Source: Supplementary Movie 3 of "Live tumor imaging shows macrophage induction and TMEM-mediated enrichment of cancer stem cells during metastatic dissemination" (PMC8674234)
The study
The authors use multiphoton microscopy through a mammary imaging window in living, anaesthetised mice bearing orthotopic MDA-MB-231 human breast cancer tumours, to follow cancer stem cells and compare them with other tumour cells. All tumour cells carry tdTomato (red volume marker) and the SORE6>GFP reporter, a destabilised green protein switched on by the stem cell factors Sox2/Oct4 or their paralogs.

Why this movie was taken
It is part of the description of how individual stem-like cells behave in the tumour. A reporter-positive (SORE6+) cell looks yellow because red and green overlap; blue shows extracellular matrix fibre (probably second harmonic signal). Single panel, close-up of one cell; the white arrow was added by the authors. The printed clock runs from 00:00 to 36:00, most likely minutes:seconds, with about 2 min between frames. No scale bar is visible and the exact host mouse strain is not stated for this movie. No drug treatment is mentioned.

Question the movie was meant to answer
How do the shape and edge of a stem-like tumour cell behave over time in relation to nearby matrix fibre?

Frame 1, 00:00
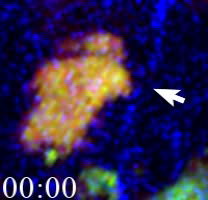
This is a human breast cancer cell living inside a mouse mammary tumour, with Sox2/Oct4-type transcription active enough to drive SORE6>GFP alongside tdTomato throughout its body. Because that GFP is destabilised, its presence means the stem-like programme has been running recently. Gene expression should shift little in 36 minutes, so the movie mainly probes the faster machinery of shape. In migrating cells generally, actin polymerisation pushes the membrane outward, integrin adhesions grip collagen, and myosin contraction pulls the body along or retracts the edge. Invadopodia, which are small actin-rich protrusions, can also deliver proteases that degrade matrix. Neither actin nor proteases are labelled here, so the cell's outline must serve as the readout.

At the start the cell is elongated and irregular, with a blunt corner bulging toward the arrowed matrix and no slender protrusion resolved there. A dimmer lobe at the end nearest that corner may be thinner cytoplasm, part of the cell outside the focal plane, or an overlapping neighbour. Fibre signal is sparse and patchy, with a broken strand beyond the arrowed flank that the cell does not visibly touch. The nearby GFP-channel-bright, tdTomato-poor bodies could be autofluorescent host cells, possibly macrophages. One still frame cannot tell whether the corner is advancing, anchored or retracting.

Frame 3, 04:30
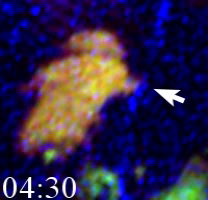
The cell is extending a small, blunt protrusion from the corner facing the matrix while its body stays in place. A faint rim appears at that corner by 02:15, and by 04:30 it is a distinct stub beyond the brighter cytoplasm. It is dimmer than the body, as expected for a thin process holding little tdTomato or GFP. Growth over minutes with the opposite end of the cell fixed fits local actin polymerisation, probably an exploratory pseudopod or an early invadopodium-like process; without actin or protease markers the two cannot be separated.

Fibre signal now lies against the stub's tip and just beside its base, where it was weaker at the start. The cell may be touching or drawing in collagen, but a small focal shift could also bring this strand into view. A faint tdTomato-rich spur on the opposite flank hints that other edges are active too. SORE6>GFP shows no clear change, so reshaping is proceeding without a visible switch in stem-like state.

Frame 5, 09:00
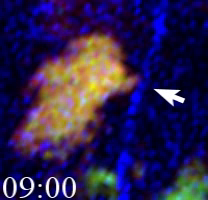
The cell is holding its protrusion against a matrix fibre rather than pushing it further. The process stays at the same corner through 06:45 and 09:00, its tip swinging slightly toward the cell's upper end but reaching no farther than at 04:30, and its base is no broader. A process that lasts this long is probably supported by continuing actin turnover, and perhaps by integrin adhesion to the fibre, though contact cannot be proven at this resolution.

The fibre now reads as a nearly continuous strand running past the tip and well beyond the cell. Because it emerged along its whole length, including far from the cell, a focal shift explains it better than the collagen recruitment I raised earlier, and new deposition this fast is unlikely.

The opposite spur has shortened, and the dim end lobe now blends into the body, favouring part of the same cell over a neighbour. The far end looks slightly extended but frayed, so the same focal shift may contribute. The cell shows no net migration, and SORE6>GFP persists.

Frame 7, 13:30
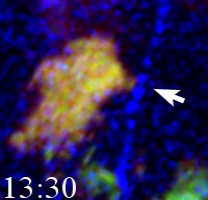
The cell keeps its protrusion beside the fibre, but the process is now shortening slightly instead of developing into a leading edge. It remains a distinct stub at 11:15, and by 13:30 it has become a smaller wedge with its tip a little nearer the body. This probably reflects actin assembly falling behind disassembly or contractile pull, although a slight focal shift could also shorten so dim a tip. The fibre stays in place and unbroken beyond its usual flicker, so there is no sign of local degradation or of the cell hauling it inward.

The opposite end is being remodelled more: its outer corner sharpens by 11:15 and then ends in a small knob. It could be a tethered tail or a second protrusion, and the stationary body favours neither.

Between this end and the GFP-channel-bright neighbour, a thin sliver becomes clear. It carries both tdTomato and GFP, in a balance like the tumour cell's at 11:15 and shifted toward GFP at 13:30, yet still far from the GFP-rich neighbour. It is therefore probably tumour-cell material, such as a fine process or a retraction remnant, though no join to the cell is resolved. SORE6>GFP persists in the tumour cell.

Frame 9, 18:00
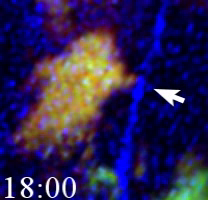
The cell briefly re-extends its protrusion toward the fibre, so the shortening I described at 13:30 was a fluctuation or focal effect rather than the start of withdrawal. By 15:45 the wedge has sharpened into a thin point; by 18:00 most of that gain is lost, leaving a distinct stub with its tip against the strand. The tdTomato it holds barely changes, so the process is changing shape more than it is growing. Re-extension at the same corner suggests a locally persistent site of actin assembly, perhaps stabilised by adhesion. The fibre bends near the tip, but it followed much the same course earlier, so the bend is not evidence of pulling, and the strand shows no lasting gap that would suggest degradation.

The opposite end moves differently: its knob becomes a sharp point by 15:45, then blunts and draws back by 18:00. That could be a released tail or a failed protrusion, but the body has not clearly advanced.

Beyond the cell's upper end, a second tumour cell starts to appear, first in tdTomato and by 18:00 faintly in GFP as well. It may be entering the optical slice or arriving from outside it. SORE6>GFP persists throughout in the followed cell.

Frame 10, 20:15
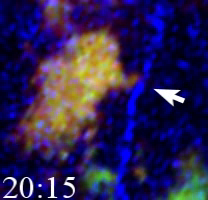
The cell pushes its protrusion slightly farther from the same site, to about its longest reach so far, similar to that at 04:30. The stub of 18:00 now has a longer neck and a blunt, knob-like end lying along the near side of the fibre. A swollen tip on a thinner neck could mean that the end is held by adhesion, or still assembling actin, while the base thins. A slight focal change could also lengthen so dim a process, and the shape alone does not identify an invadopodium.

The body does not follow. Its matrix-facing edge is no closer to the fibre, and if anything lies slightly farther away, while the opposite end changes by no more than its usual fluctuation. Extension without movement of the body is what probing looks like, rather than a step of migration. The fibre bends beside the tip, but it did so before, and its signal is otherwise unchanged along the cell, so there is no sign of pulling or degradation.

The second tumour cell beyond the upper end is now distinct in both reporters. SORE6>GFP persists in the body.

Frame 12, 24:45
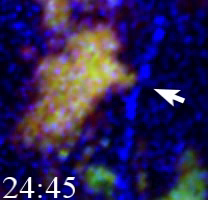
The cell is reinforcing its protrusion from the base rather than lengthening it. At 22:30 the neck thins until the dim knob is barely joined to the body, yet by 24:45 the process is a broad wedge containing brighter tdTomato and GFP, with its tip still beside the fibre. Cytoplasm has probably flowed into a process kept in place by actin or adhesion, although a focal shift could also reveal a thicker part of it. Cytoplasmic filling would suit a pseudopod better than a narrow invadopodium, without excluding one.

The flank behind the wedge draws in and straightens, leaving small separate spots, perhaps retraction remnants or parts of the sliver seen earlier. The far end extends a little at 22:30 and is back by 24:45, so it fluctuates without pulling the body forward.

The fibre is now broken beside the tip, but equally so well away from the cell. Focus or signal loss therefore explains the gap better than local proteolysis. SORE6>GFP persists.

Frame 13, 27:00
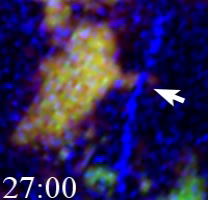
The cell now appears to send material past the fibre, the clearest extension so far. The process that ended beside the strand at 24:45 remains a stout, tdTomato-filled stub, and a separate tdTomato-bearing tip, with some GFP, now lies in line with it on the far side. Rapid actin-driven extension may have pushed a slender process across, but tdTomato falls to background where the strand runs, so no connecting neck is resolved. A very thin neck above or below the optical slice, or a detached fragment of cell material, would look the same, and this view cannot show whether the path goes over, under or through the fibre. Matrix crossing suits an invadopodium-like process, without proving one. The filling I described at 24:45 is largely sustained in tdTomato, though GFP has fallen back somewhat.

The fibre has filled in where it was broken beside the tip, which argues against proteolysis there. A gap now sits just above the crossing, but similar gaps have come and gone, so it is not evidence of degradation.

The body stays in place and SORE6>GFP-positive; weak GFP in the far tip probably reflects its small volume, not a change in stem-like state.

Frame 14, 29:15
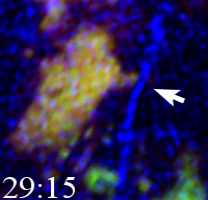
The cell no longer holds a clear tip beyond the fibre, so the crossing I described at 27:00 was either a brief probe or an effect of focus. Only a faint trace of tdTomato remains on the far side, while the process ends as a short, blunt stub on the near side, reaching as far as before. The stub holds less tdTomato and GFP than at 27:00, so the lost tip did not visibly refill it; material may have returned to the body, or both parts may have moved out of the optical slice. Invadopodia in culture typically last for hours, yet those in three-dimensional matrix grow by cycles of extension and retraction (PMC4227649). Loss within about two minutes therefore argues against a stable crossing without excluding an invadopodium.

The strand is continuous beside the stub, with no hole left where the tip appeared to cross. Its new breaks lie farther along, away from the process, and give no evidence of proteolysis. The body shows no clear advance toward the fibre, and SORE6>GFP persists, so probing remains uncoupled from migration.

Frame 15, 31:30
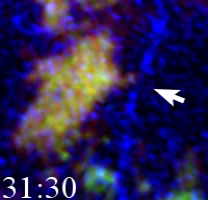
The cell still holds a small process at the same corner, but it has lost more cytoplasm: the stub of 29:15 is now a faint neck ending in a dim knob that reaches almost as far. This resembles the thinning at 22:30. The cell may be draining cytoplasm back into its body while actin or adhesion holds the tip, but the focus has probably shifted too, so true retraction cannot be read from this frame.

The fibre has faded most beside the tip, just where invadopodial proteolysis would be expected. It has also weakened well away from the process, toward the far end of the cell, while the stretch beyond the cell's upper end stays bright. Proteases acting at one small process could not weaken the distant strand within about two minutes, so an uneven change of optical slice explains this better, although one frame alone cannot exclude a local cut.

The opposite flank shows a dim, tdTomato-rich bulge near its upper shoulder, possibly renewed edge activity or a different optical slice. The body has not advanced, and SORE6>GFP persists.

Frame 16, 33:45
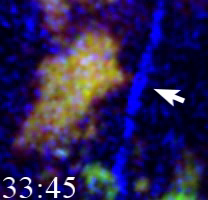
The cell withdraws its protrusion to the shortest since it first appeared. The neck and knob of 31:30 shrink to a dim tdTomato-rich nub on the pointed corner of the body, with almost no GFP left in it, and its tip now stops short of where it had been held. The corner itself is bright, so cytoplasm is present up to the base while the slender part empties. Actin disassembly or myosin pull probably draws the process in, although a tip leaving the optical slice would look similar. Its contents have fallen steadily since 27:00, so this looks like a gradual decline rather than another brief flicker.

The fibre returns as a thick, straight, nearly continuous strand along its whole length, including beside the tip, so the gap there at 31:30 was not proteolysis. Its remaining small breaks lie away from the process.

No tip is visible beyond the fibre. The opposite shoulder bulge has gone, so it was transient or out of plane. The body has not clearly migrated, and SORE6>GFP persists.

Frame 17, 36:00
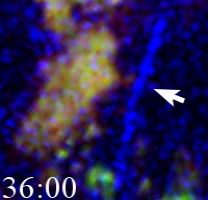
The cell ends the movie with a weak process still at the same corner, partly restored after its near loss at 33:45. The body corner has drawn back, leaving a dim, tdTomato-rich neck and tip that reach slightly farther than before, beside the fibre. The tip may be held by adhesion while the body edge recedes, or the cell may be starting another small extension; a change of optical slice remains possible.

The neighbouring tumour cell beyond the upper end has brightened again in both reporters. Over the movie that cell has risen while the followed cell's tdTomato and GFP have each fallen by about two fifths, so a slow shift in depth is likely, with bleaching perhaps adding to the loss. Because both reporters fall together, the dimming is no evidence that the stem-like programme is switching off.

The fibre stays continuous beside the tip and fades mainly farther along, away from the process, so there is still no evidence of local proteolysis.

Over 36 minutes, this SORE6>GFP-positive cell repeatedly reshaped one matrix-facing site without net migration toward the fibre. That fits a dynamic, invadopodium-like process or a small pseudopod; without actin, adhesion or protease markers, the movie cannot decide between them.

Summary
A SORE6>GFP-positive breast cancer cell combines a stem-like transcriptional state with a mobile edge. In such cells, actin assembly generally pushes the membrane out, while adhesion and myosin hold or retract it. This cell has a blunt corner at 00:00 and extends a short process from it by 04:30. The process then stays at that corner, beside a matrix fibre, shortening slightly at 13:30, re-extending briefly at 15:45 and reaching farther again at 20:15. It thins at 22:30, fills into a broad wedge by 24:45 and stays full at 27:00, when a separate tip appears beyond the fibre. That tip is almost gone by 29:15. The process then empties steadily to a dim nub at 33:45 and is only partly restored at 36:00. The opposite end also reshapes, with a knob at 13:30 that later draws back. The body makes no net advance toward the fibre. tdTomato and GFP in the followed cell both dim by about two fifths while a neighbour brightens, so a slow depth shift, perhaps with bleaching, probably affects several of these readings; the reporter signal nevertheless persists.

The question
The movie answers this partly. The cell keeps an elongated, irregular body while repeatedly reshaping a small process at one matrix-facing corner. Emergence shows best between 00:00 and 04:30, filling between 22:30 and 27:00, possible crossing of the fibre at 27:00, and withdrawal from 29:15 to 33:45. This fits an invadopodium-like process or a small pseudopod probing the matrix. In earlier intravital work on MDA-MB-231 tumours, slow cells bore small protrusions, often beside collagen, that had cortactin at their tips and were lost on Tks5 knockdown (PMC4227649), which makes the first reading plausible here. The frames do not establish contact, pulling or degradation: fibre gaps close again, or also appear far from the cell. With one cell, no SORE6-negative cell in this movie and no actin or protease marker, it cannot show that this behaviour is specific to stem-like cells; the study's companion movies, in which SORE6-negative fast cells move without spikes, address that comparison.

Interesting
First, the process persists near one site while its length and filling vary. An adhesive or cortical landmark may localise actin assembly there. Confidence is moderate for site persistence and low for cytoplasmic flow. Fast z-stacks with labelled actin, cortactin and Tks5, plus integrin blockade, would test this.

Second, a tumour cell carrying both reporters emerges beyond the upper end by 18:00, is distinct by 20:15 and is bright at 36:00, close to the followed cell. It could be approaching, or simply entering the optical slice as tissue drifts in depth. I favour the latter with moderate confidence, because the followed cell dims over the same period. Volumetric tracking against fixed matrix landmarks would separate these.

Third, GFP-channel-bright, tdTomato-poor bodies stay near the cell throughout. They may be autofluorescent host cells, possibly macrophages, which elsewhere induce invadopodia on contact with tumour cells (PMC5129016). Confidence in their identity is low, and no interaction is shown. Spectral imaging and a macrophage label would identify them; depletion would test whether they influence protrusion.

